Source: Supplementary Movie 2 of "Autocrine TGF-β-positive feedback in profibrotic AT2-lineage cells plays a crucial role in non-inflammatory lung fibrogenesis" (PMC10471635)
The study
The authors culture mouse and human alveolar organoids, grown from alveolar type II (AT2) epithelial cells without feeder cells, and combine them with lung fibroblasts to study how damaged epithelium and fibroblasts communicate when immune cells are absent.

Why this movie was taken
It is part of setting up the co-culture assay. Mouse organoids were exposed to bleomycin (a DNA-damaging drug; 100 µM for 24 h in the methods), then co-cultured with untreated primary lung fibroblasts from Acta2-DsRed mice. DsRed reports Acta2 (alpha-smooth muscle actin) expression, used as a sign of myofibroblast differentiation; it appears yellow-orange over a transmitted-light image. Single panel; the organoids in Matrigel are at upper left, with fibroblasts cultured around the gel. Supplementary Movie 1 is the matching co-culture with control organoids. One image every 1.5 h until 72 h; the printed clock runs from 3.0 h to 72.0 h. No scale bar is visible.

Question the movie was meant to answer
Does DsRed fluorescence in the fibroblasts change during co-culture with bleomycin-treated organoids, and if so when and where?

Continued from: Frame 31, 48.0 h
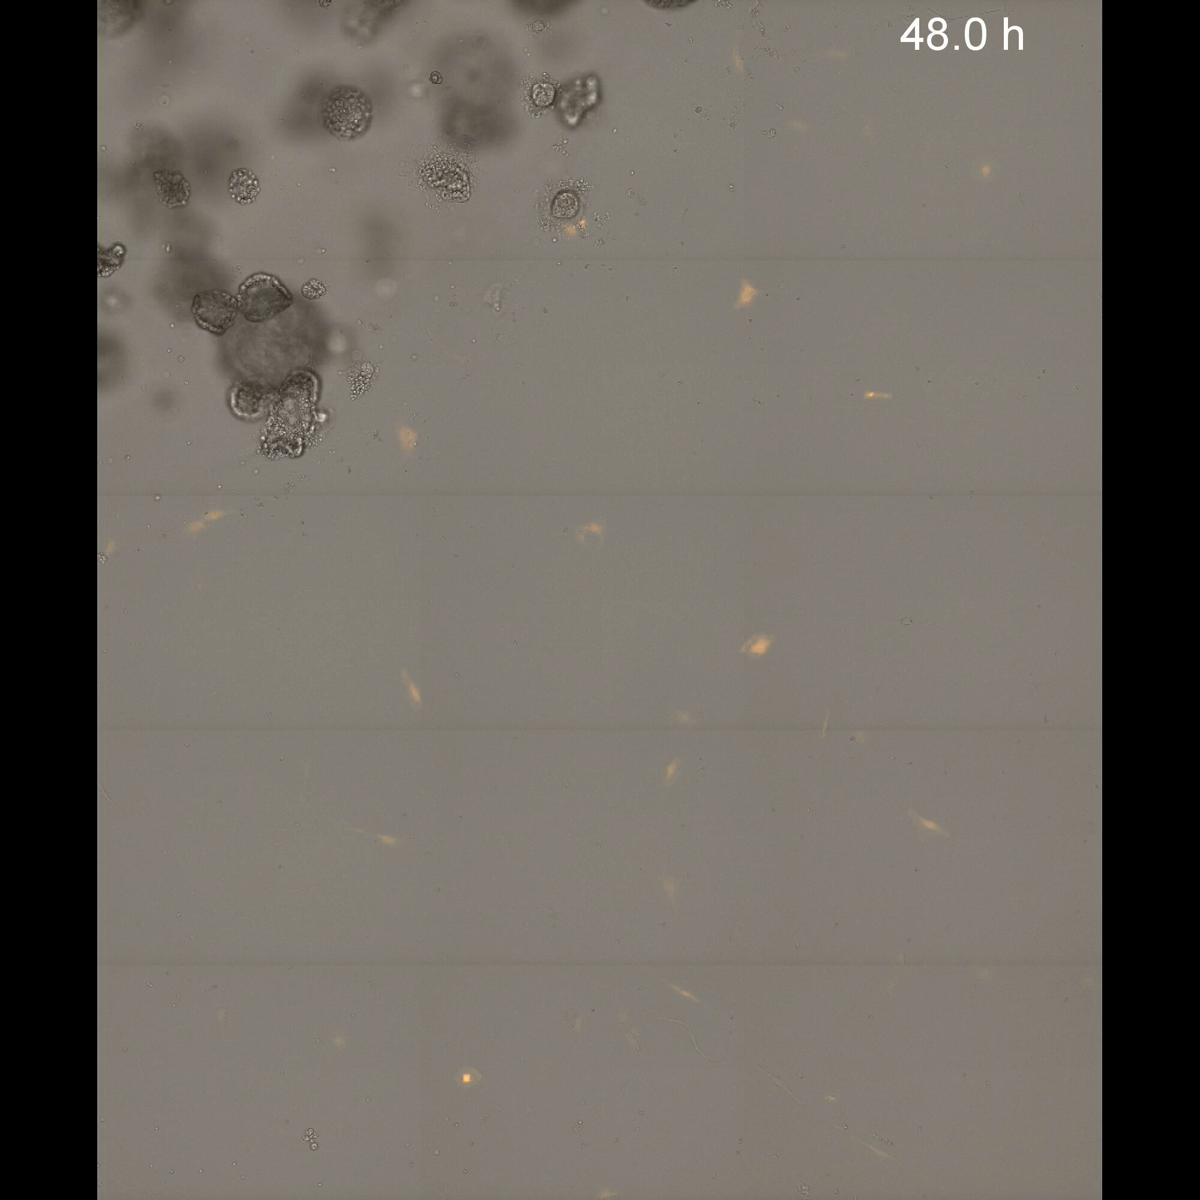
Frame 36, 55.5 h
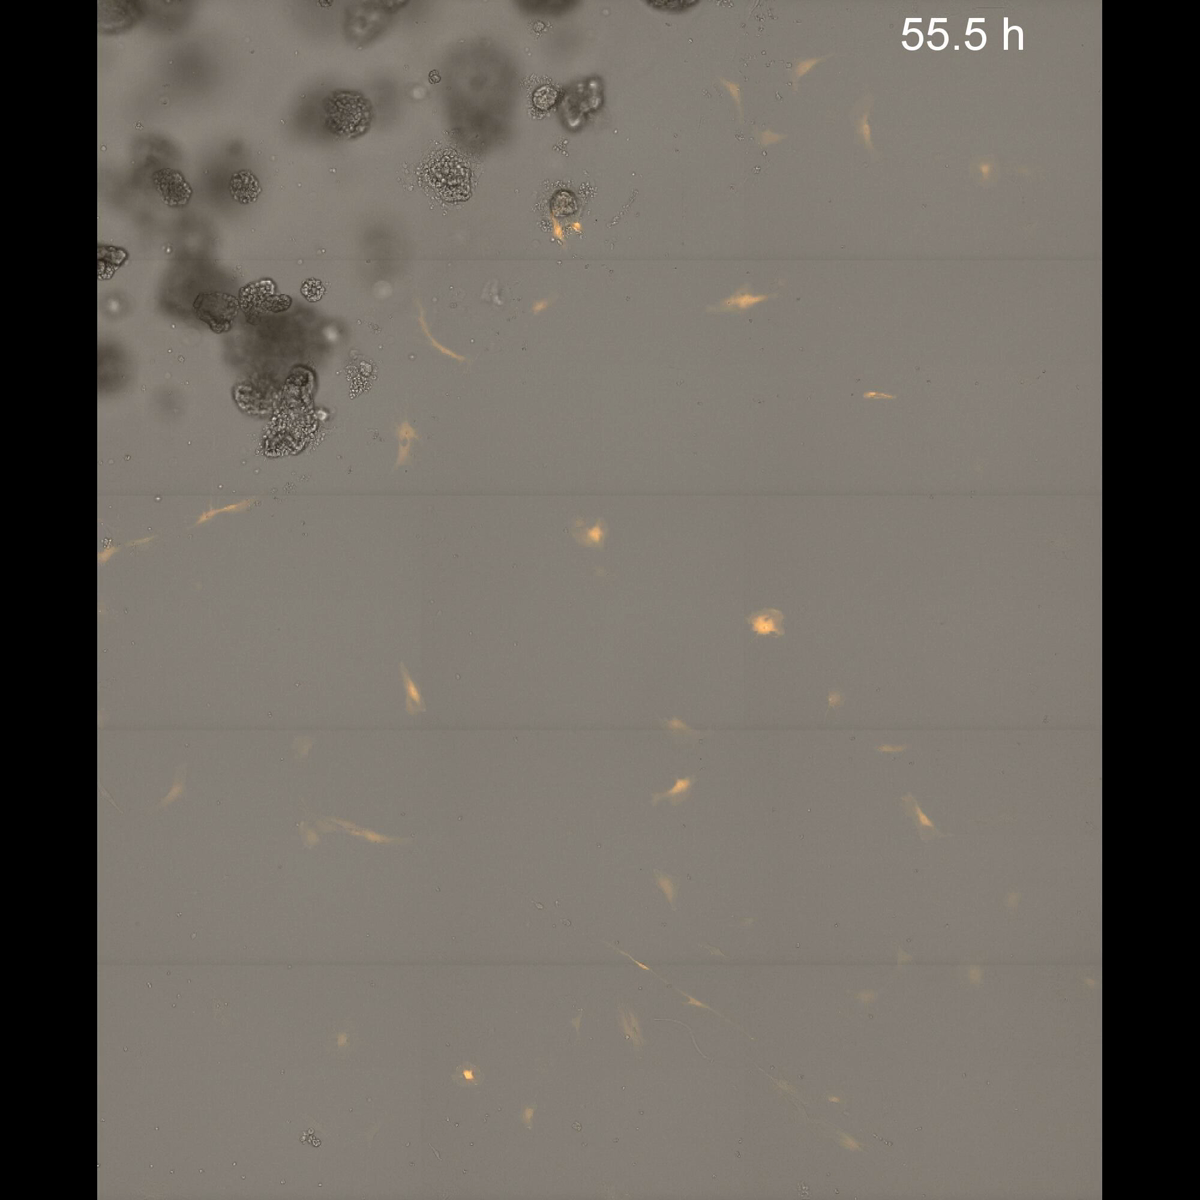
Acta2 induction keeps building fast, and the responding fibroblasts now look more like spread, polarised mesenchymal cells. DsRed-positive cells rise to roughly 35-45 and total reporter nearly triples in 7.5 h, so earlier positives are brightening as well as new ones joining. One broad cell beyond the gel stretches into a long spindle by about 52.5 h, probably through adhesion and cytoskeletal tension. Another elongates, then pulls in its processes and becomes compact between 54 and 55.5 h; it could be entering mitosis, detaching or simply changing its adhesions.

Near the epithelium, a long curved fibroblast gains reporter from about 49.5 h, and the cells beside the debris-ringed organoid brighten, one reaching to its edge. Contact may reinforce activation there, but distant cells brighten too, so a local source remains unproven.

Meanwhile one of the touching pair caves in at about 51 h and turns granular by 52.5 h, its partner deflates by 55.5 h, the large cyst behind them collapses into a dark mass, and the elongated organoid loses its clear lobe. The debris-ringed organoid darkens as well, so its persistence looks less secure. Loss of lumens and epithelial integrity thus accompanies rising Acta2 reporter, without establishing cause.

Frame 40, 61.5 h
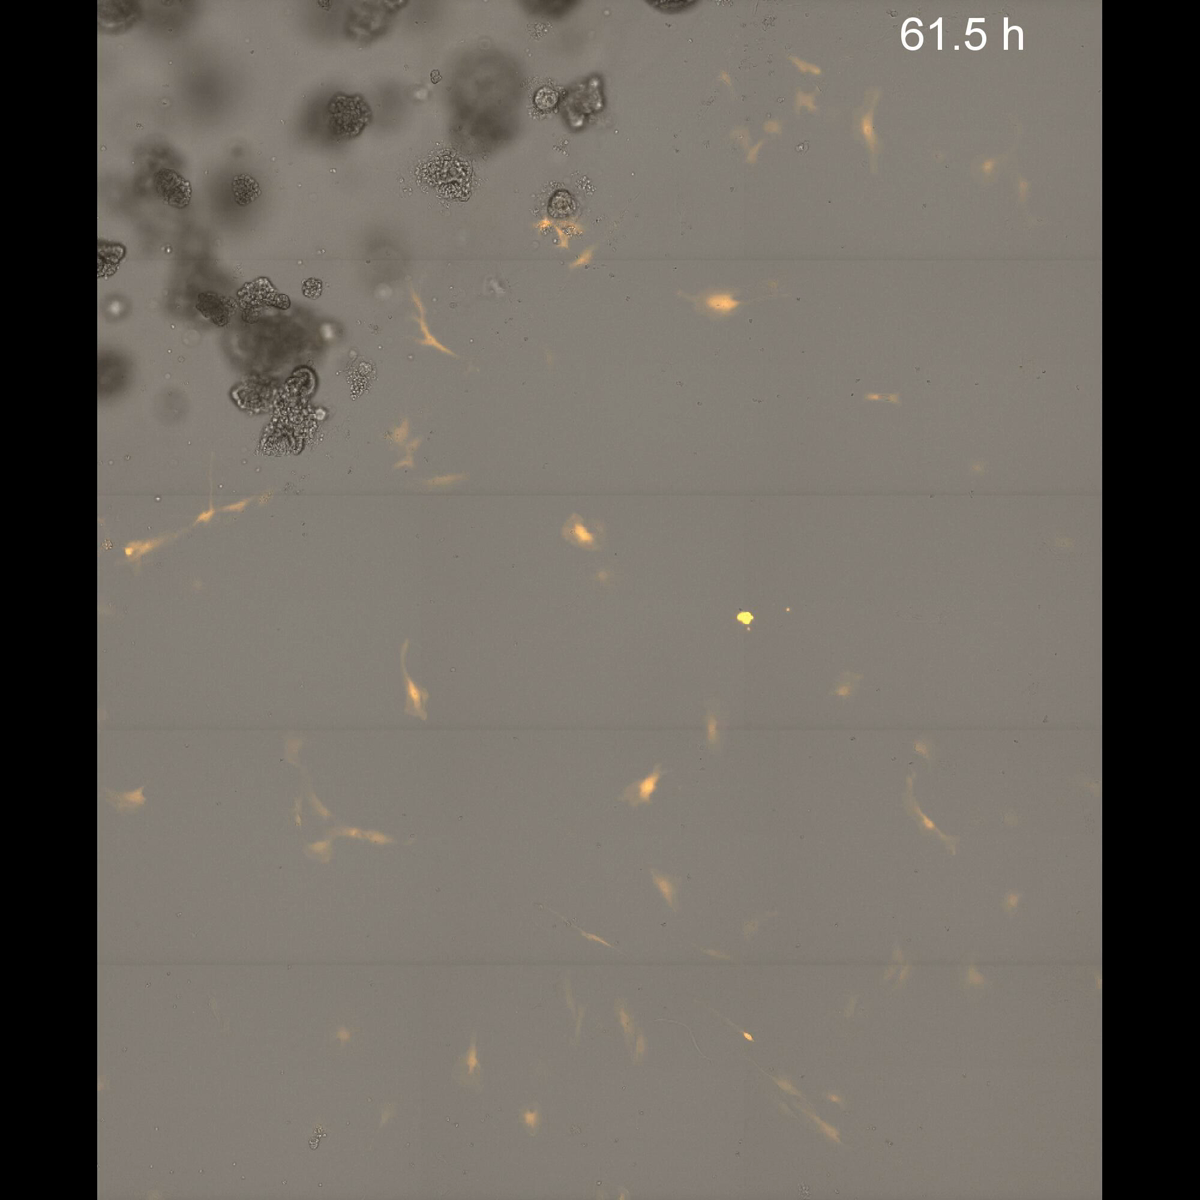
Acta2-expressing fibroblasts are now becoming a motile, increasingly branched population: DsRed-positive cells rise to roughly 50-60, and total reporter increases by about three quarters. One migrates steadily toward the debris-ringed organoid, where neighbouring positive cells extend branched processes around its edge. This could be chemotaxis or attachment to debris or matrix, but one track cannot exclude random migration. Near the upper edge, about three positive cells become five or six; one of them draws into a compact bright body at 60 h, and a joined pair of dimmer cells lies there at 61.5 h, so division may contribute, as may late reporter onset or arrival. Reporter now becomes denser around the gel than in the farthest area, a slope the control co-culture lacks, though a few strong cells carry much of it.

Not every responder stays spread. One broad cell outside the gel narrows into a bright spindle by 60 h, then collapses by 61.5 h into a compact, intense body with a small separate fragment. Concentrating existing DsRed into a rounder cell would brighten it without new expression; the fragment favours death, though mitotic rounding remains possible. The distant compact-core signal instead spreads into a spindle, so that cell was viable.

The organoids mostly keep compacting: the partner in the touching pair shrinks to a dense mass, and two rounded ones deeper in the gel become smaller and darker.

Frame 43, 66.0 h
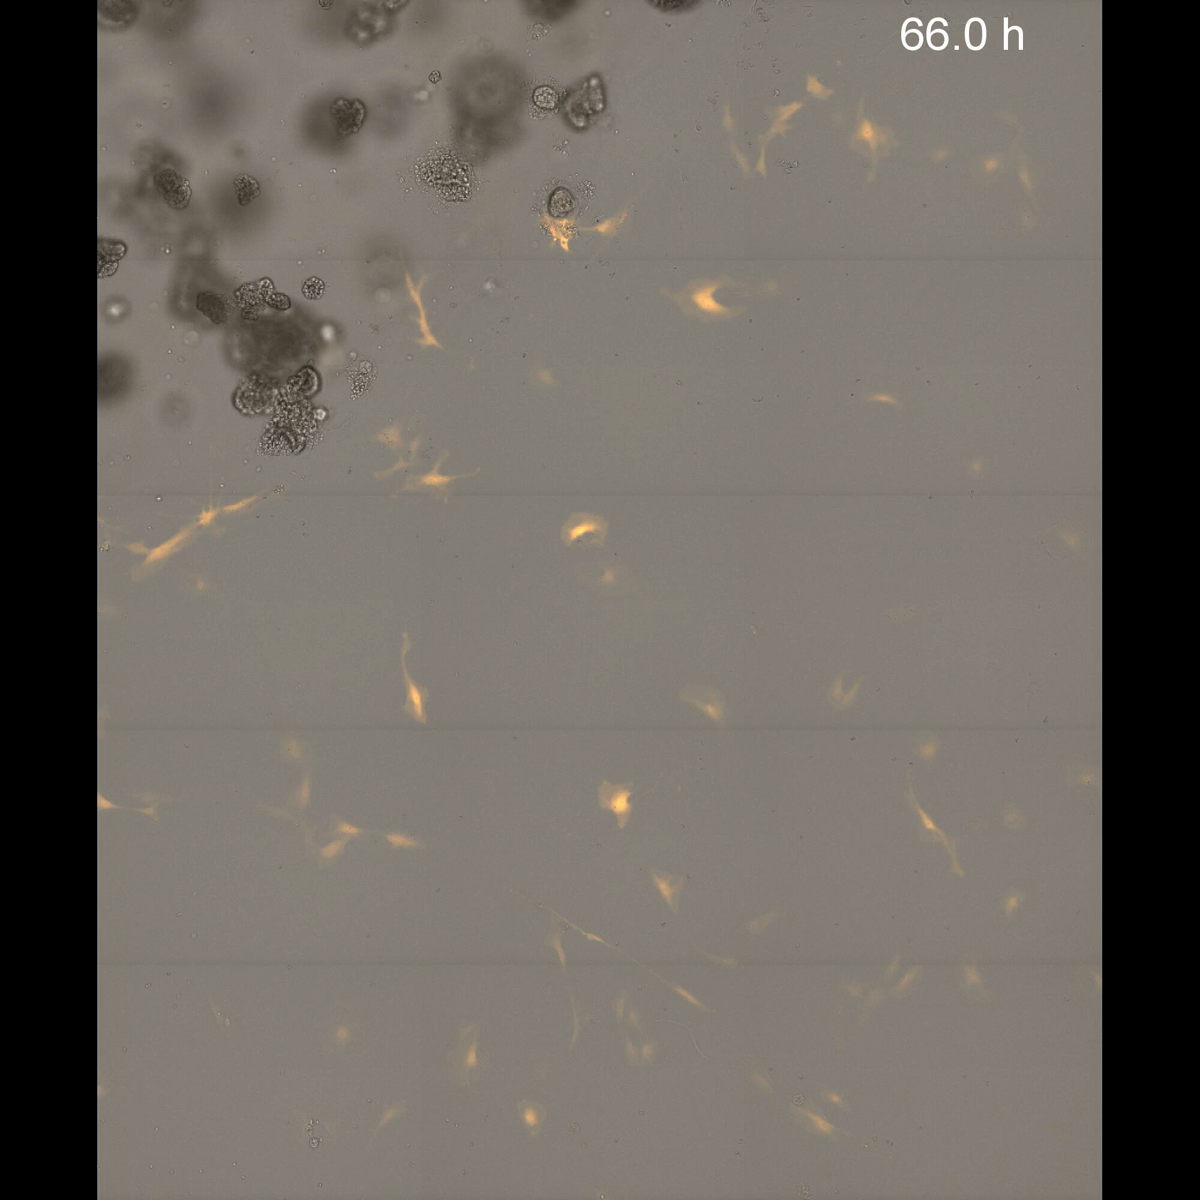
Acta2-positive fibroblasts keep gaining reporter even as fewer new ones join: the count stays near 50-60, but total DsRed rises by more than a third in 4.5 h, mainly because existing cells brighten and spread. The spindle below the elongated organoid becomes branched by 64.5 h and nearly doubles its reporter, while two bright cells farther out broaden and turn, probably remodelling actin and adhesions. A distant spindle crawls well over its body length, away from its neighbours. Beside the debris-ringed organoid, another positive cell moves closer and extends processes as its neighbour brightens, which fits attachment or local attraction. Reporter stays densest around the gel, although motile cells occur both near and far.

The intense compact cell is gone by 63 h, leaving only tiny fragments, so detachment after death is now more likely than mitosis. Another far cell rounds into a bright spot at 64.5 h; by 66 h the rounded, granular body is still there but its DsRed is gone, as when a dying cell's membrane fails and leaks its contents. A different far cell goes the other way: a single compact cell at 63 h is replaced at 64.5 h by two dim parallel bodies with about the same combined reporter, which could be daughter cells or one cell spreading around an unlabelled centre.

The organoids remain collapsed, with two smaller ones becoming more distinctly lobed, perhaps through compaction of surviving cells.

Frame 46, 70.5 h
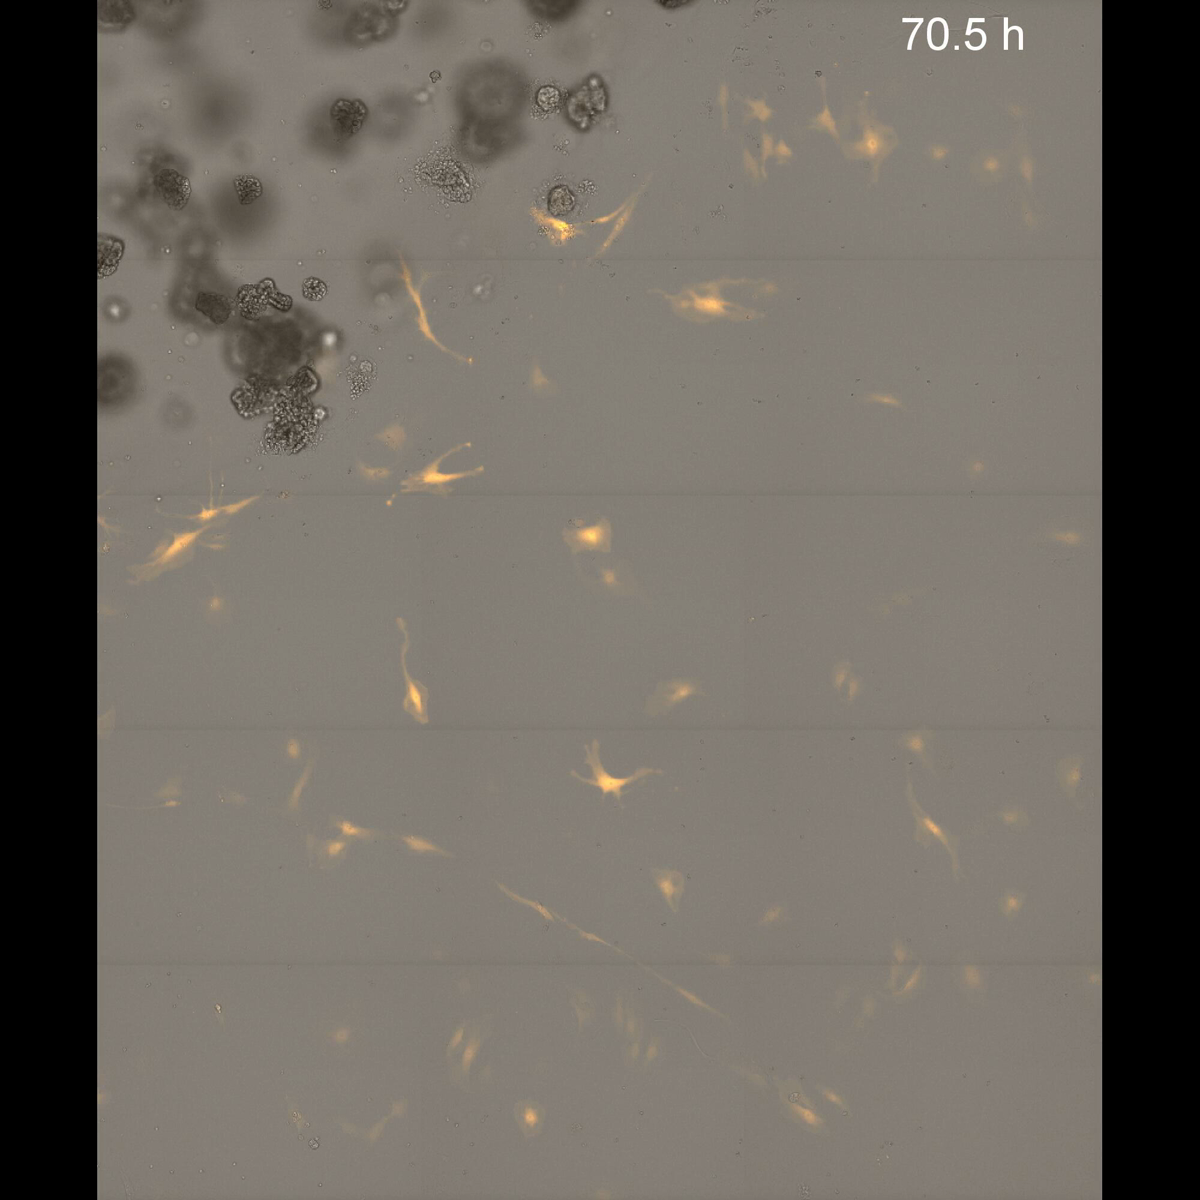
The Acta2-positive fibroblasts are remodelling and making contacts while their reporter continues to climb. Total DsRed rises by more than a third again in 4.5 h, and isolated cells that can be followed gain roughly a fifth or more, so production still outpaces loss; the count increases to roughly 60-80, depending on how dim and touching cells are separated. A bright, broad cell far from the gel grows arms by 67.5 h and is star-shaped by 69 h. The cell below the elongated organoid forms a long fork, gains about three quarters more reporter and leaves thin, beaded ends behind, probably retraction fibres from strong adhesions. The curved fibroblast at the gel lengthens at both ends. Farther out, a spindle swings round by 69 h to line up with its neighbours in an end-to-end chain, perhaps by contact guidance or shared tension. Beside the debris-ringed organoid, a positive cell is replaced by two diverging arms or overlapping cells. A small second positive body appears beside a distant cell at 67.5 h and is clearly separate by 70.5 h, which could mean division or the arrival of a neighbour, but no mitosis is seen.

A granular organoid near the debris-ringed one breaks into an angular remnant with loose fragments, so epithelial loss continues. Reporter rises most around the gel, and shapes change both near and far.

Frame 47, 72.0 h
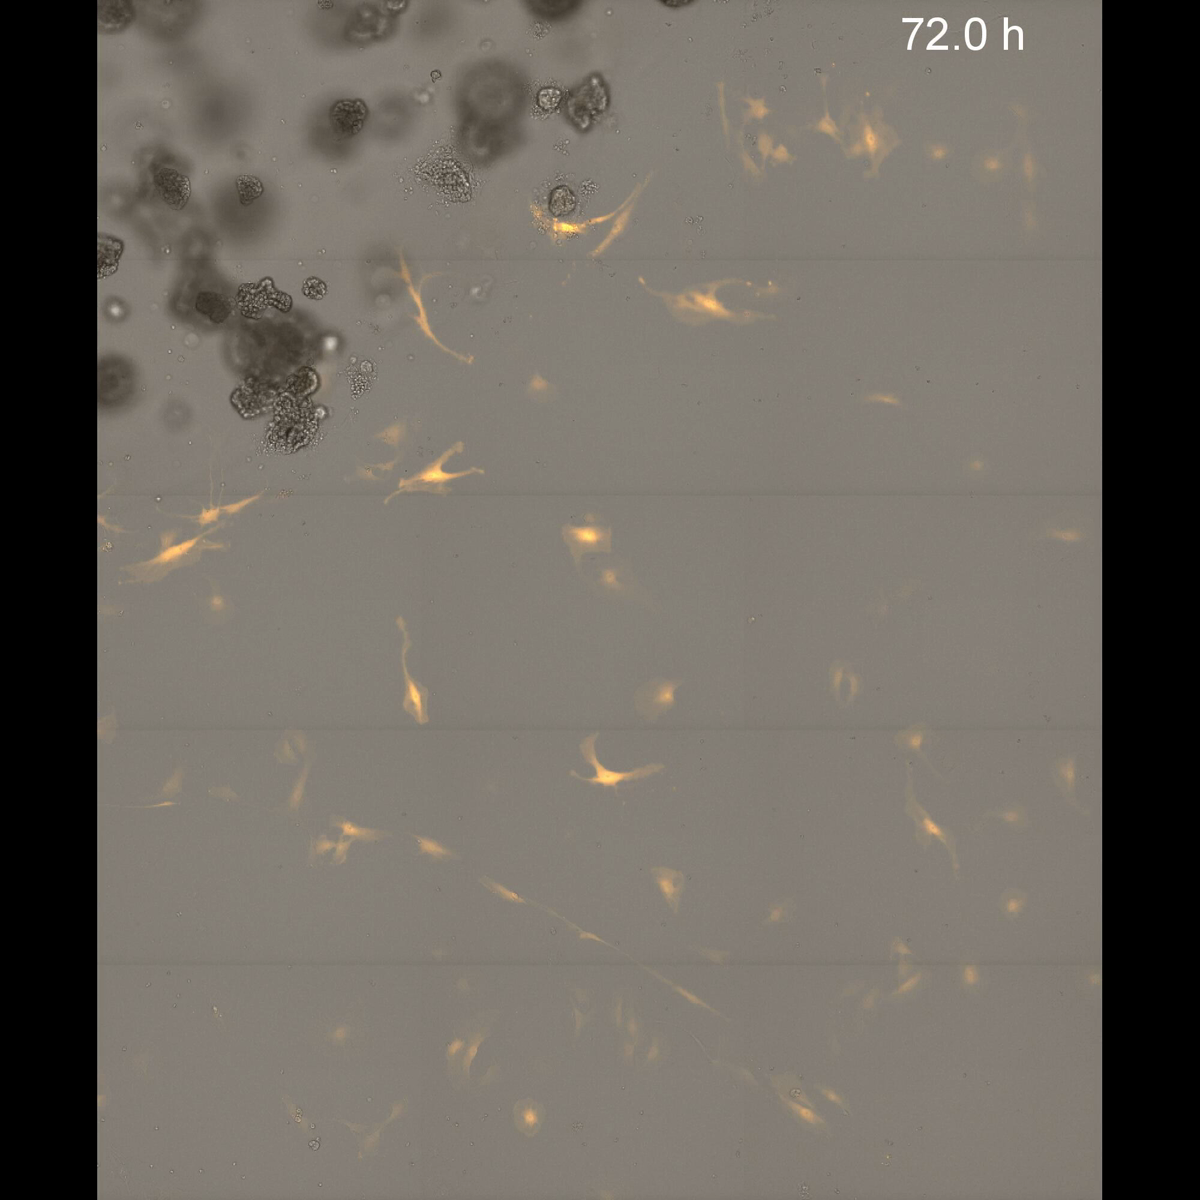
The Acta2-positive fibroblasts end the movie still gaining reporter, with no plateau. Total DsRed rises about another tenth in this last 1.5 h and is double its value at 61.5 h, while the number of positive cells, roughly 60-80, barely changes in this step. The forked cell below the elongated organoid brightens as it pulls in its beaded tail and broadens, as expected of retracting adhesions, while the star-shaped cell draws into a smooth crescent, as tension does between anchored arms. Beneath the debris-ringed organoid, two positive cells now form an almost continuous arc, probably by overlap or contact.

The distant pair that formed at 64.5 h now shows as two facing crescents, and a compact cell far below the gel opens into a similar dim pair. Both could be daughters respreading, or single cells spread around an unlabelled centre, since no mitosis was caught.

The organoids barely change. Overall, DsRed appears at about 27-30 h in scattered places, climbs to the end, and from about 60 h is densest around the gel. The control co-culture starts at the same time but reaches only about half the total reporter and shows no consistent slope, which fits injured epithelium amplifying an activation that culture alone, or epithelium of any kind, can start.

